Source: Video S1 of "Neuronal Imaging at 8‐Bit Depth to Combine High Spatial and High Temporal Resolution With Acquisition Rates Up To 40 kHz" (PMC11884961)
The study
The authors record calcium or voltage dye fluorescence in mouse brain slices at 8-bit depth and sum neighbouring pixels offline, to test what can be measured at kHz rates over large frames.

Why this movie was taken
It is the large-field test. A hippocampal slice (350 µm thick, 5-week-old C57BL/6j mouse), including parts of CA3 and CA1, is stained with the calcium indicator Fluo-4 AM. A stimulating electrode at the end of the stratum lucidum, on the mossy fibre (MF) pathway, delivers six pulses at 100 Hz. Grey is the transmitted light image; colour is fractional fluorescence change (∆F/F0), from 0.7% to 2.8% (dark red highest; lower values not shown), spatially smoothed. Single panel, 2 ms between frames, each averaging four frames taken at 2 kHz; about 150 ms in all. Recorded field 996 × 660 pixels, about 1 µm each. No clock or scale bar is mentioned.

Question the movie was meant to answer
Does calcium fluorescence change in the slice around the stimulation, and if so when and where?

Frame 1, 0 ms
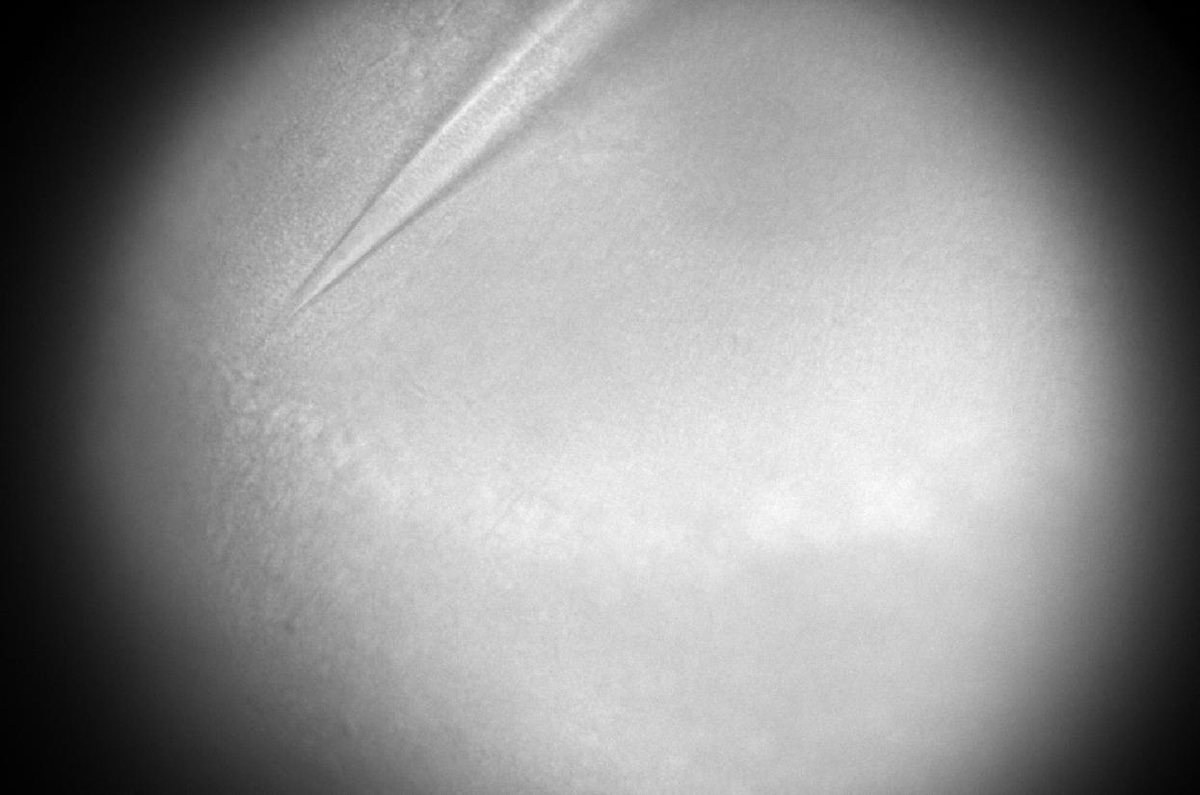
This is a living hippocampal slice in which dentate granule cell axons, the mossy fibres, run through stratum lucidum and contact the proximal dendrites of CA3 pyramidal cells. Known anatomy adds two onward routes: CA3 cells excite one another through recurrent collaterals and excite CA1 through Schaffer collaterals, while interneurons recruited along the way restrain that spread. Mossy fibre synapses typically release little transmitter to a single spike but facilitate strongly, so six pulses at 100 Hz, spanning about 50 ms, should build up their drive.

Fluo-4 AM enters cells and is trapped once esterases cleave it. It should report calcium entering through voltage-gated channels in axons and boutons, and through channels and NMDA receptors in dendrites and somata. Because the loading is not cell-type specific, each smoothed patch pools neurons, neuropil and possibly glia.

For now the tissue is at rest as far as this map can tell: no region exceeds the 0.7% ∆F/F0 cutoff, although smaller or isolated single-cell signals could be hidden. The stimulating electrode's tip lies beside a curving band of grainy tissue, probably the pyramidal cell body layer. The contrast here is transmitted light, so bright tissue does not mean high calcium.

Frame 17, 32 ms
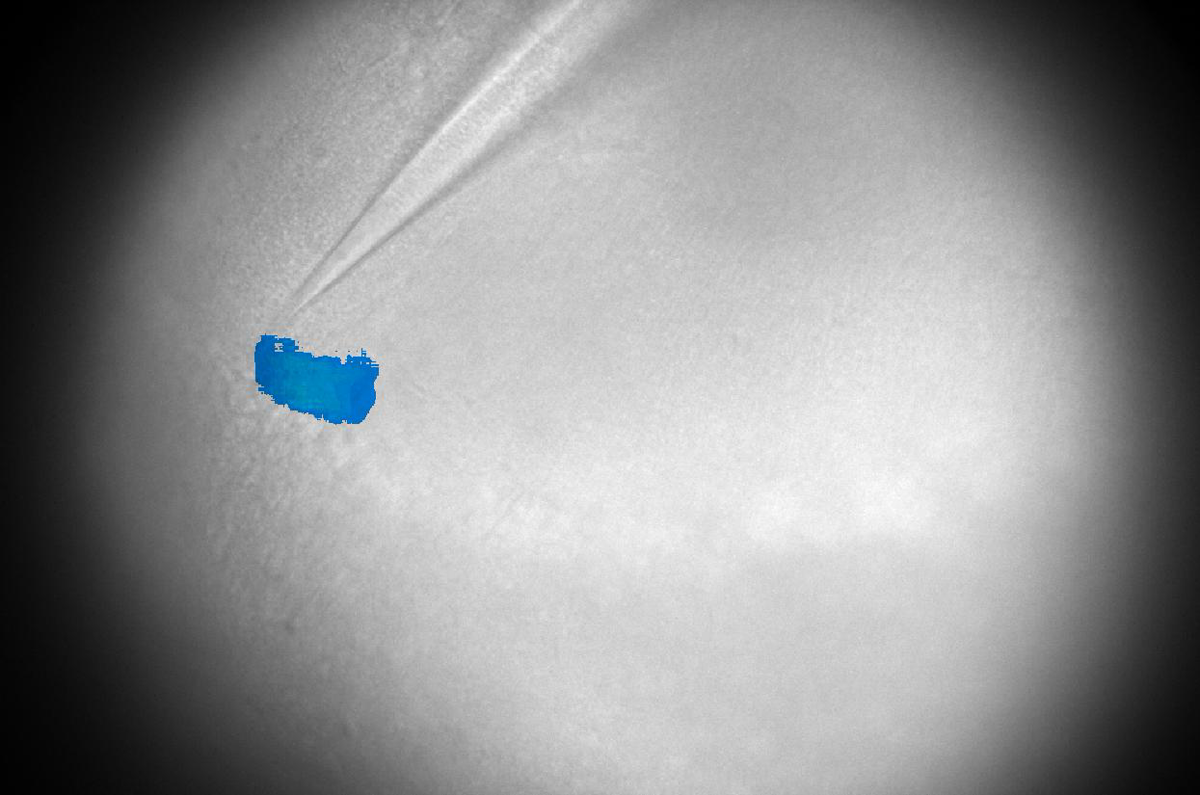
The tissue beside the electrode has begun to respond: calcium has risen in a patch roughly 100 µm long and half as wide, still near the low end of the scale. The patch starts at the tip and runs along the inner edge of the presumed pyramidal layer, as expected if the pulses recruited mossy fibres in stratum lucidum.

Each spike probably opens voltage-gated calcium channels in axons and their large boutons. Because Fluo-4 signals usually decay over much more than the 10 ms between pulses, successive entries should add up. CA3 dendrites, depolarised by facilitating synapses, may already contribute; this map cannot separate them from boutons.

In other work mossy fibre spikes cover 100 µm in under a millisecond, so the patch's extent more likely reflects how many fibres were recruited, and the cutoff, than a slowly travelling front. Most of the cell layer and all distant tissue remain below threshold, so there is no sign yet of widespread recurrent or Schaffer collateral recruitment.

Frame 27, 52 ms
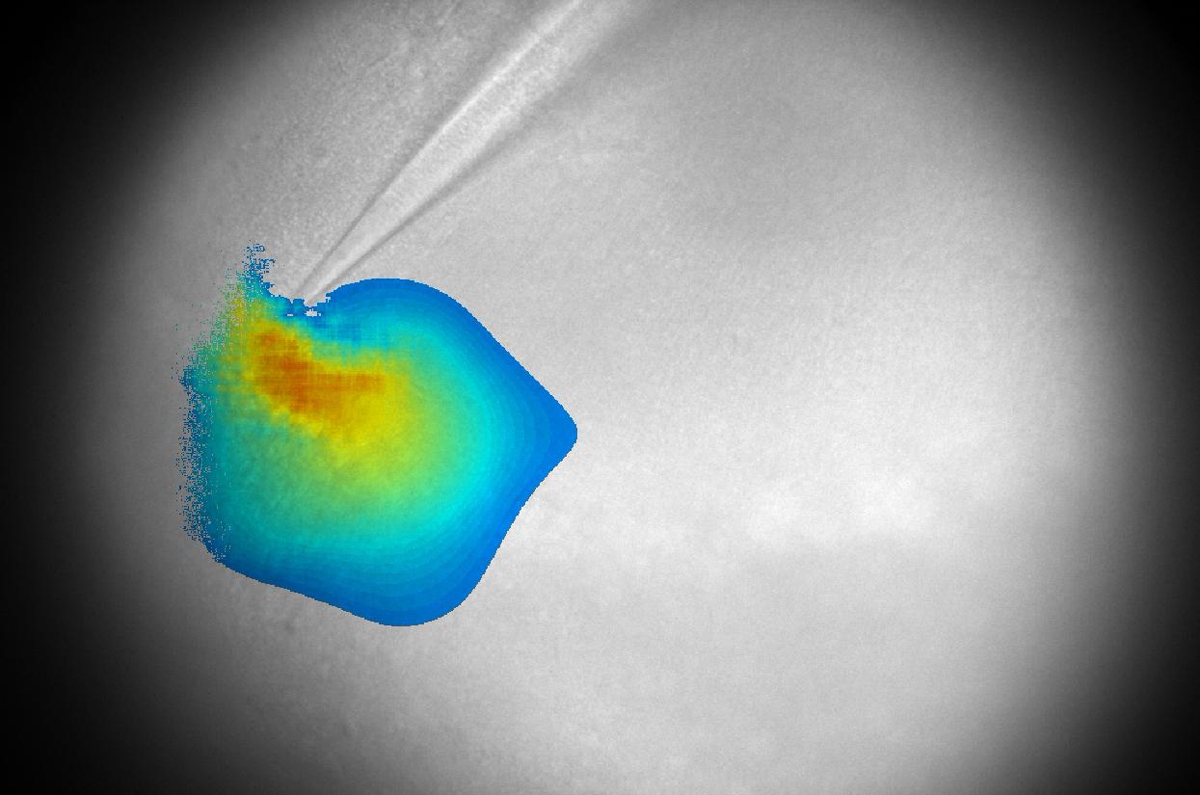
The stimulated CA3 tissue is now adding up calcium pulse by pulse. Calcium jumps between 38 and 44 ms, levels off and slips a little near the tip by 48 ms, then jumps again to 52 ms. This 10 ms rhythm matches the 100 Hz train and supports the earlier idea that each entry builds on the last before Fluo-4 can decay.

The largest rise, now toward the upper end of the scale, lies along the same strip beside the tip that responded first, where mossy fibres probably fire directly. The response now spans about 320 µm, covering the adjacent cell layer and tissue beyond it. Facilitating synapses may by now be depolarising or firing CA3 cells, with some recurrent excitation, but smoothing and light scatter also widen this halo.

During the last jump the core strengthens far more than the outline advances, which favours stronger local signals over a travelling wave. A narrow tongue reaches about 60 µm farther toward presumed CA1 at 50 ms but mostly withdraws by 52 ms, so it is more likely weak signal flickering across the cutoff than recruited tissue. Distant tissue toward presumed CA1 stays below threshold.

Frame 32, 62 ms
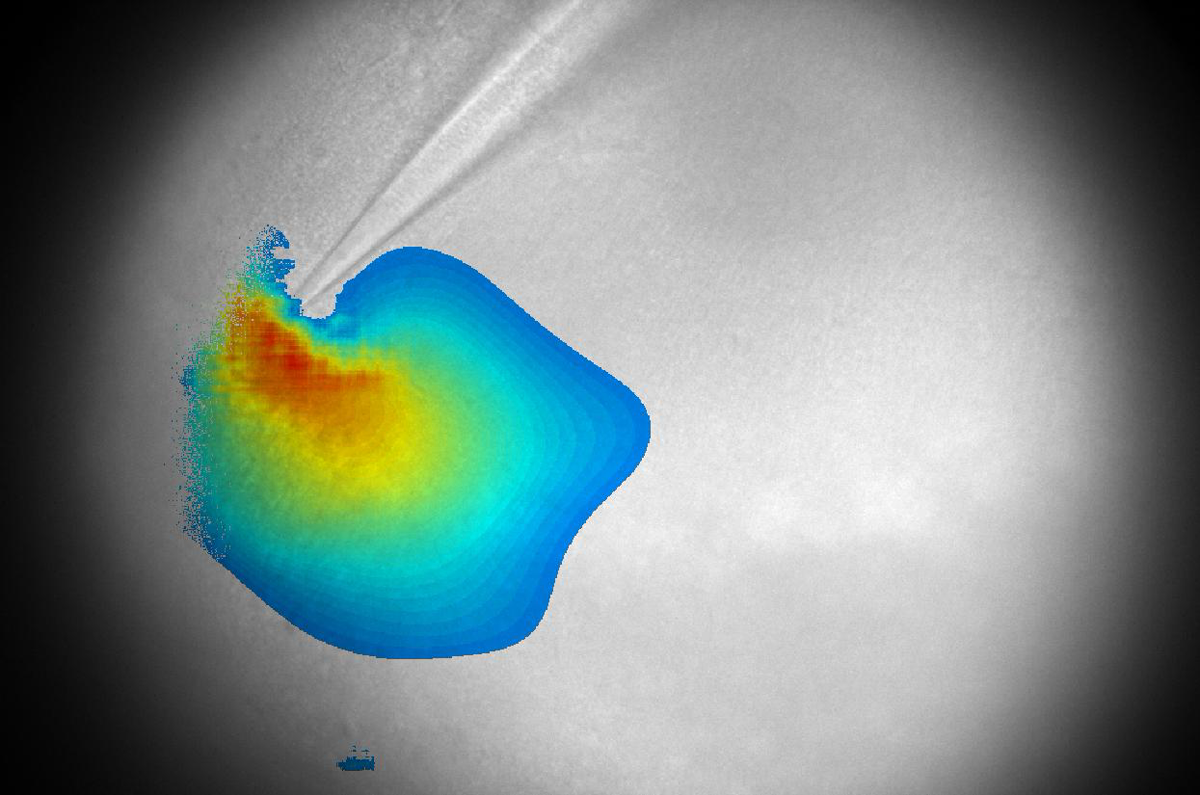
The mossy fibre strip has taken another calcium step, after easing by about 6% between 52 and 58 ms. By 62 ms the strip is brighter than before, near the top of the scale. This is the third step at 10 ms spacing, as expected if each pulse drives another synchronous volley of spikes. The easing suggests that buffering and diffusion remove some calcium within milliseconds, but it is small and not far above the frame-to-frame noise; each entry clearly outweighs the loss.

The CA3 tissue around the strip behaves differently: it goes on brightening until about 54 ms, after the strip has peaked, and then roughly holds while the strip dims. CA3 dendrites and somata, driven a little later through the mossy fibre synapses, would give that order; scatter from a fading strip would not by itself make its surroundings brighter.

The responding area reaches about 60 µm farther toward presumed CA1, unevenly. Growing signals crossing the cutoff could explain this as well as newly recruited cells; more distant CA1 tissue shows no clear response.

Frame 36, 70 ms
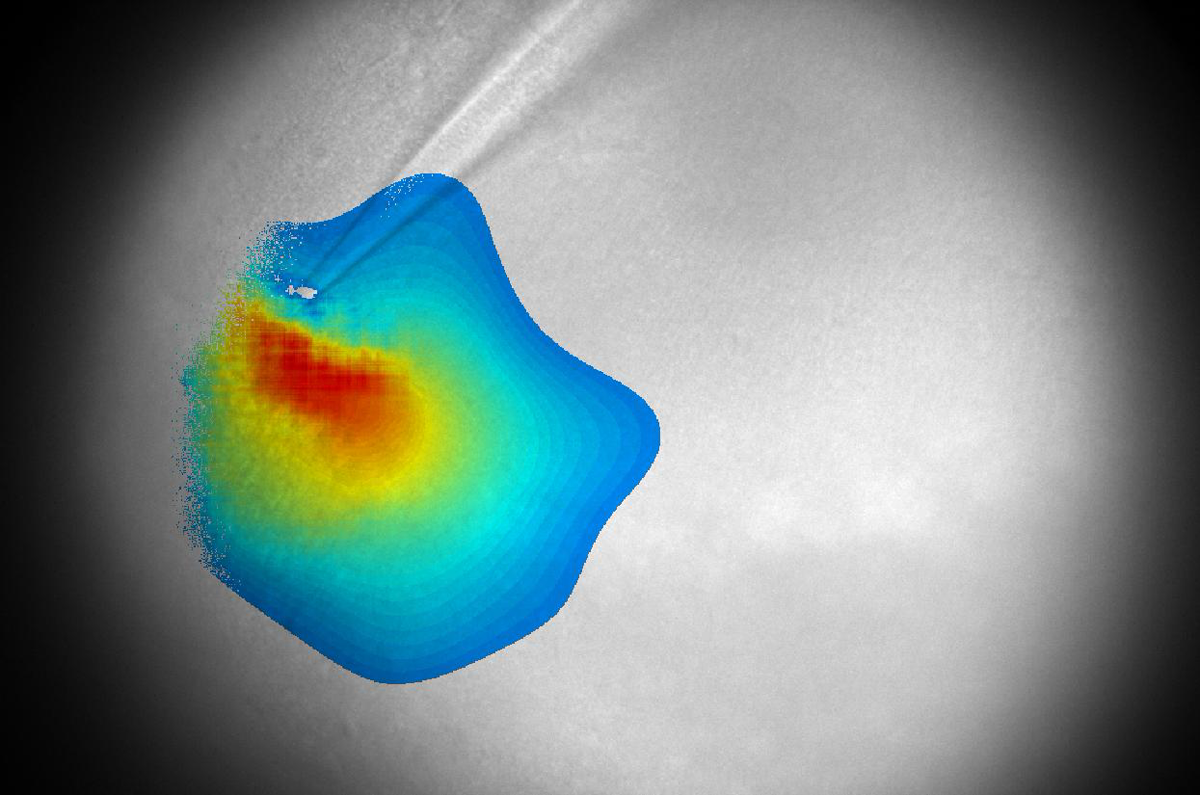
The mossy fibre strip has answered another pulse: calcium eases back between 64 and 68 ms, then jumps within 2 ms to its highest level yet. This fourth resolved step, again about 10 ms after the last, shows that the fibres probably still follow 100 Hz this late in the train, and that entry still outpaces clearance.

Near-peak calcium now fills about 120 µm of the strip, extending farther along it from the tip. Boutons there have probably accumulated residual calcium, which in other work promotes facilitated release; CA3 dendrites excited by that release may add to the signal, but the map cannot separate the two. The strip is now near the top of the scale, so further rises may be hidden.

The edge toward presumed CA1 moves only about 10 µm, which argues against a wave of recruitment travelling that way. The response does spread around the electrode shaft, but weak signal, scatter and smoothing make new firing there uncertain.

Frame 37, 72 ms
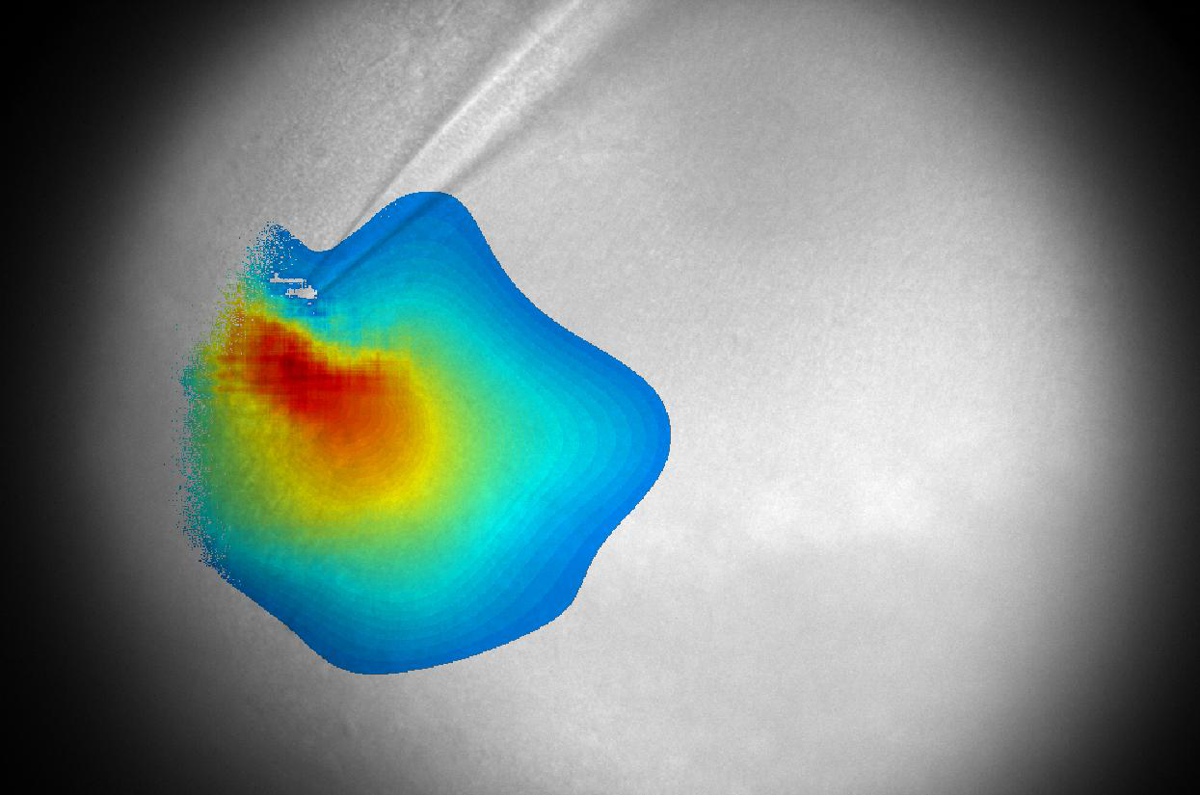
The CA3 tissue beside the mossy fibre strip now answers the latest pulse, about 2 ms after the strip did. At 70 ms it had barely moved; by 72 ms the moderately high signal toward the presumed cell layer and CA1 brightens by roughly 0.1% ∆F/F0, more than the strip itself gains in this interval. The strip is only completing its response: a small core close to the electrode tip, now at about the top of the scale, climbs slightly further while the far end holds. That tail probably reflects the end of calcium entry and Fluo-4 still binding it.

A lag of about 2 ms suits CA3 cells being excited after a synaptic delay. Conduction along the fibres over this distance would take well under a millisecond, and fixed smoothing or scatter of the strip's signal would rise together with it. This is one pulse, so noise still has to be excluded.

The boundary toward presumed CA1 advances only about 10 µm, and more distant CA1 stays below threshold. Around the electrode shaft the response has pulled back a little, so the spread I noted there at 70 ms was probably weak signal flickering across the cutoff, not newly recruited tissue.

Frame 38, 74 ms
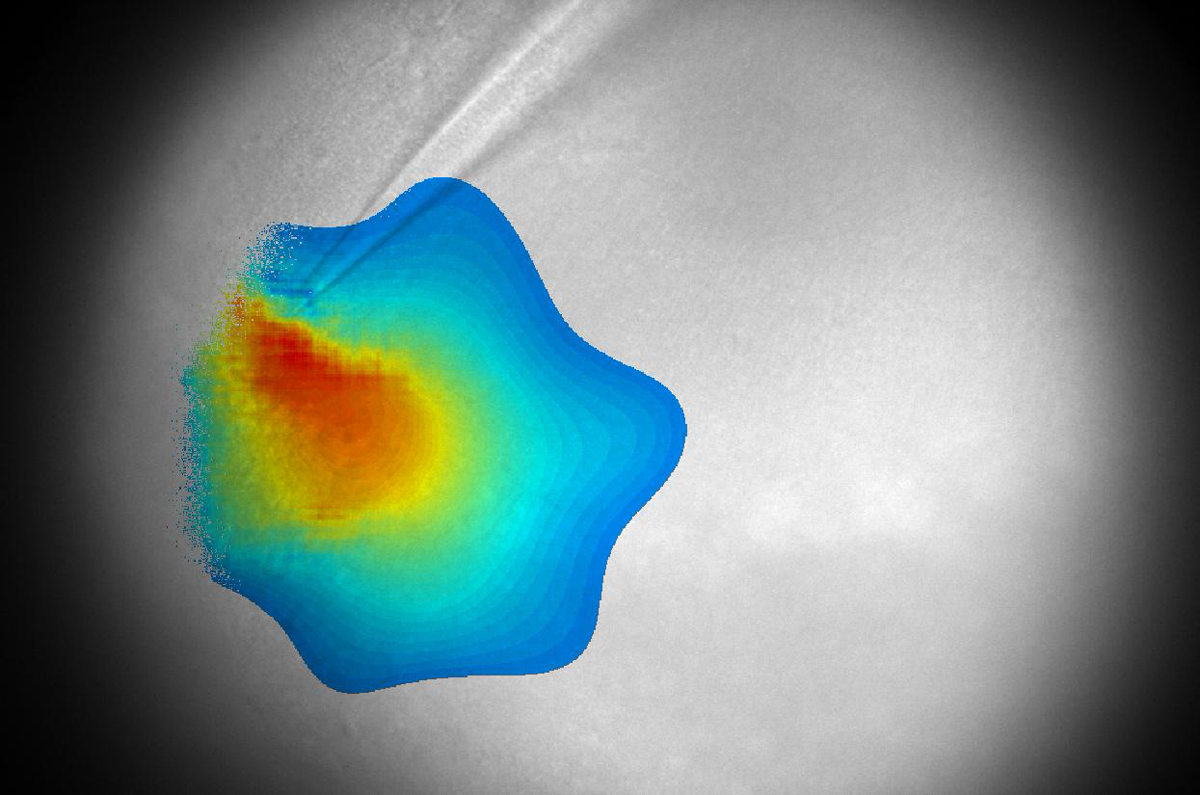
The mossy fibre strip and the CA3 tissue around it are now moving in opposite directions. Calcium in the strip's core has started to fall about 4 ms after the latest step, probably as buffers and diffusion dissipate the synchronous entry. Meanwhile the moderately high signal spreads into the adjoining tissue, away from the electrode.

Scatter or fixed smoothing of a fading strip should not by itself make its surroundings brighter, so this strengthens the case for a separate, later source. CA3 dendrites and somata excited after a synaptic delay, perhaps with recurrent input, are good candidates, although one 2 ms interval cannot exclude noise.

The outer boundary advances unevenly, mostly by 10 to 35 µm, including about 13 µm toward presumed CA1. Its lobes probably reflect weak, smoothed signals near the cutoff rather than anatomical pathways. Signal also returns around the electrode tip, consistent with threshold flicker, and distant CA1 remains below threshold.

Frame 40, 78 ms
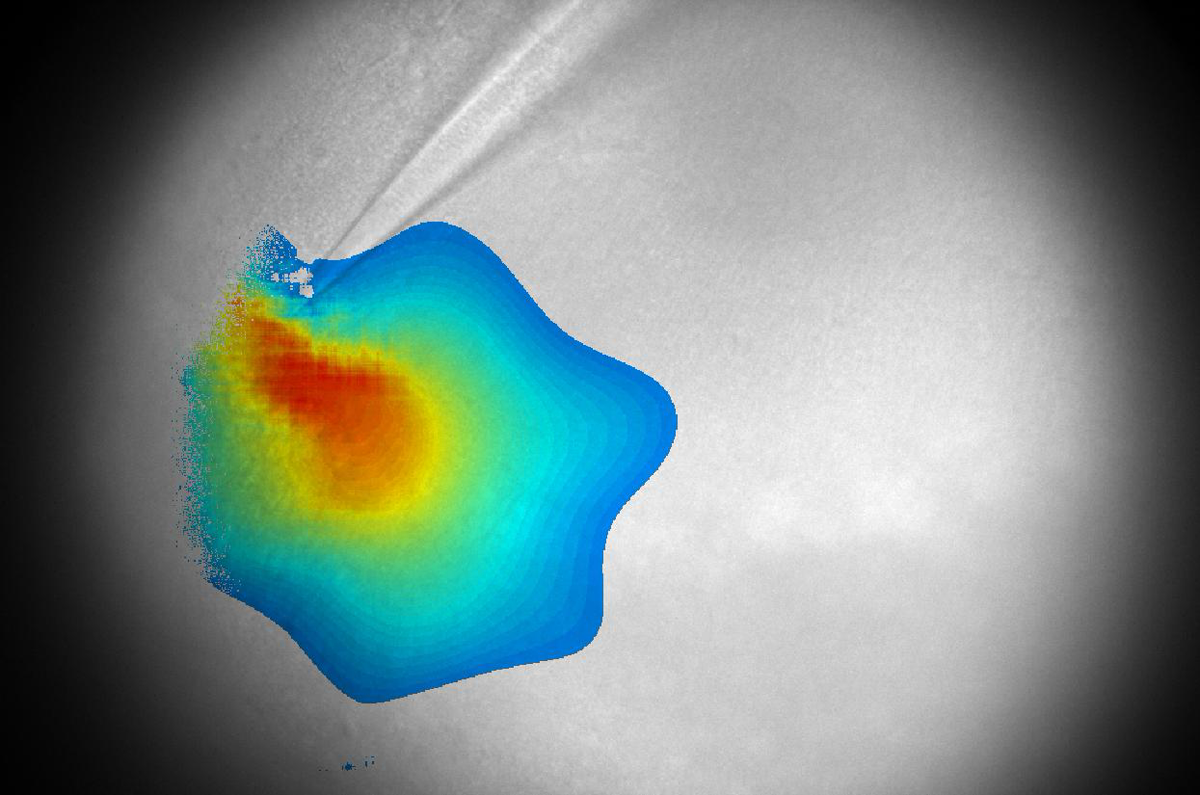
The mossy fibre strip is between steps: calcium near the electrode tip eases slightly, as expected when buffering, diffusion and pumping act without a fresh volley of spikes. The strip's farther part stays high, even brightening slightly, so the peak shifts a few tens of micrometres from the tip. Spikes cover that distance in well under a millisecond, so uneven clearance, slower dendritic calcium or noise are likelier causes than a travelling signal.

The adjoining CA3 tissue keeps the level it reached at 74 ms: through 76 and 78 ms its signal changes by hardly more than 0.03% ∆F/F0. The late gain after the last pulse was therefore not a single-frame flicker, which supports a separate source that follows the fibres, most simply CA3 dendrites and somata. Only the dim outer margin retreats, by about 8 µm toward presumed CA1 and about 40 µm beside the electrode shaft. Distant CA1 shows no sustained response.

The steps near 40, 50, 60 and 70 ms predict another near 80 ms, if the 32 ms response was to the first pulse.

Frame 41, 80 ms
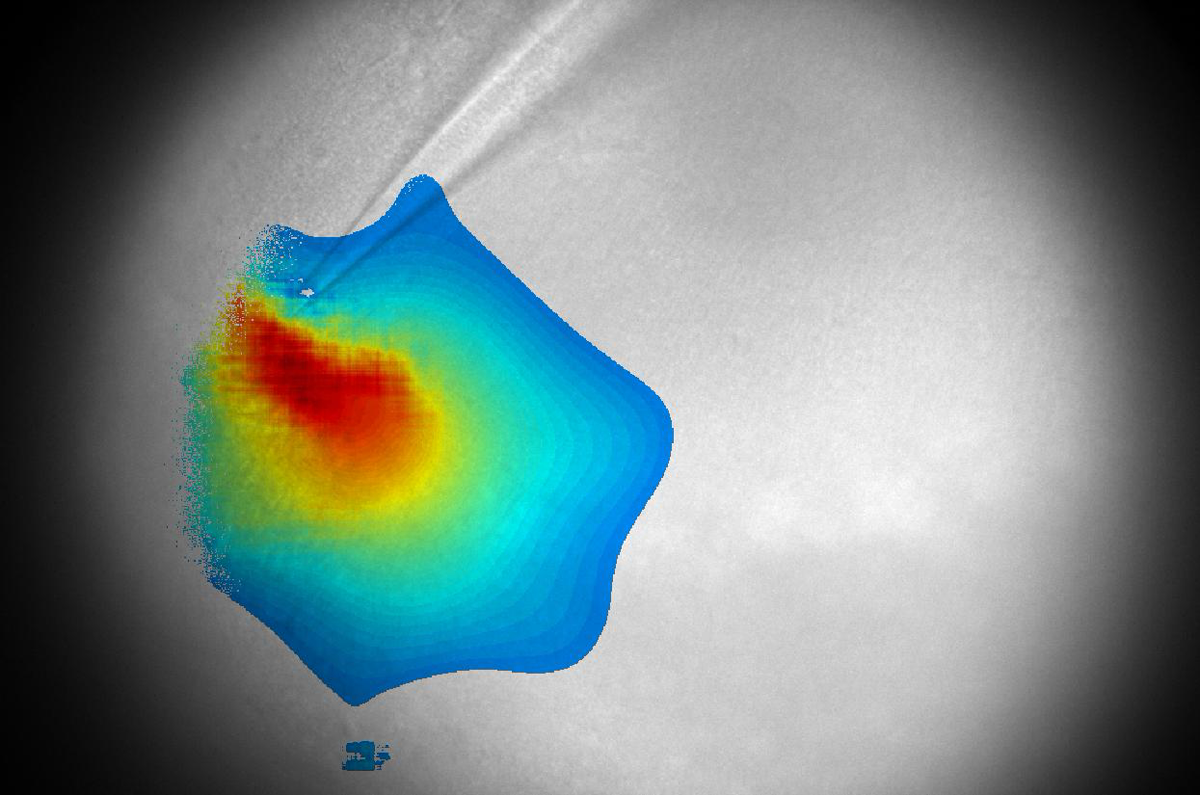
The mossy fibre strip has answered another pulse, on the schedule the earlier steps predicted: calcium jumps within 2 ms to its highest level yet, near the top of the scale. Counting the 32 ms response, this is the sixth, so it is probably the last of the train; the absence of a step near 90 ms would confirm that.

The part nearest the tip recovers most strongly, undoing the outward peak shift. That suggests uneven clearance between volleys, with boutons there probably still firing synchronously and each entry adding to residual calcium. The adjoining CA3 tissue does not join in: while the strip gains about 0.2% ∆F/F0, the tissue toward the cell layer and CA1 stays level or slips slightly. The same happened at 70 ms, so the fibres again respond first, and scatter from the strip contributes little there.

The edge toward presumed CA1 hardly moves despite this strong local rise, again arguing against a spreading wave. The new lobe along the electrode shaft and a small isolated patch beyond the main response are near the cutoff, so they are not convincing recruitment.

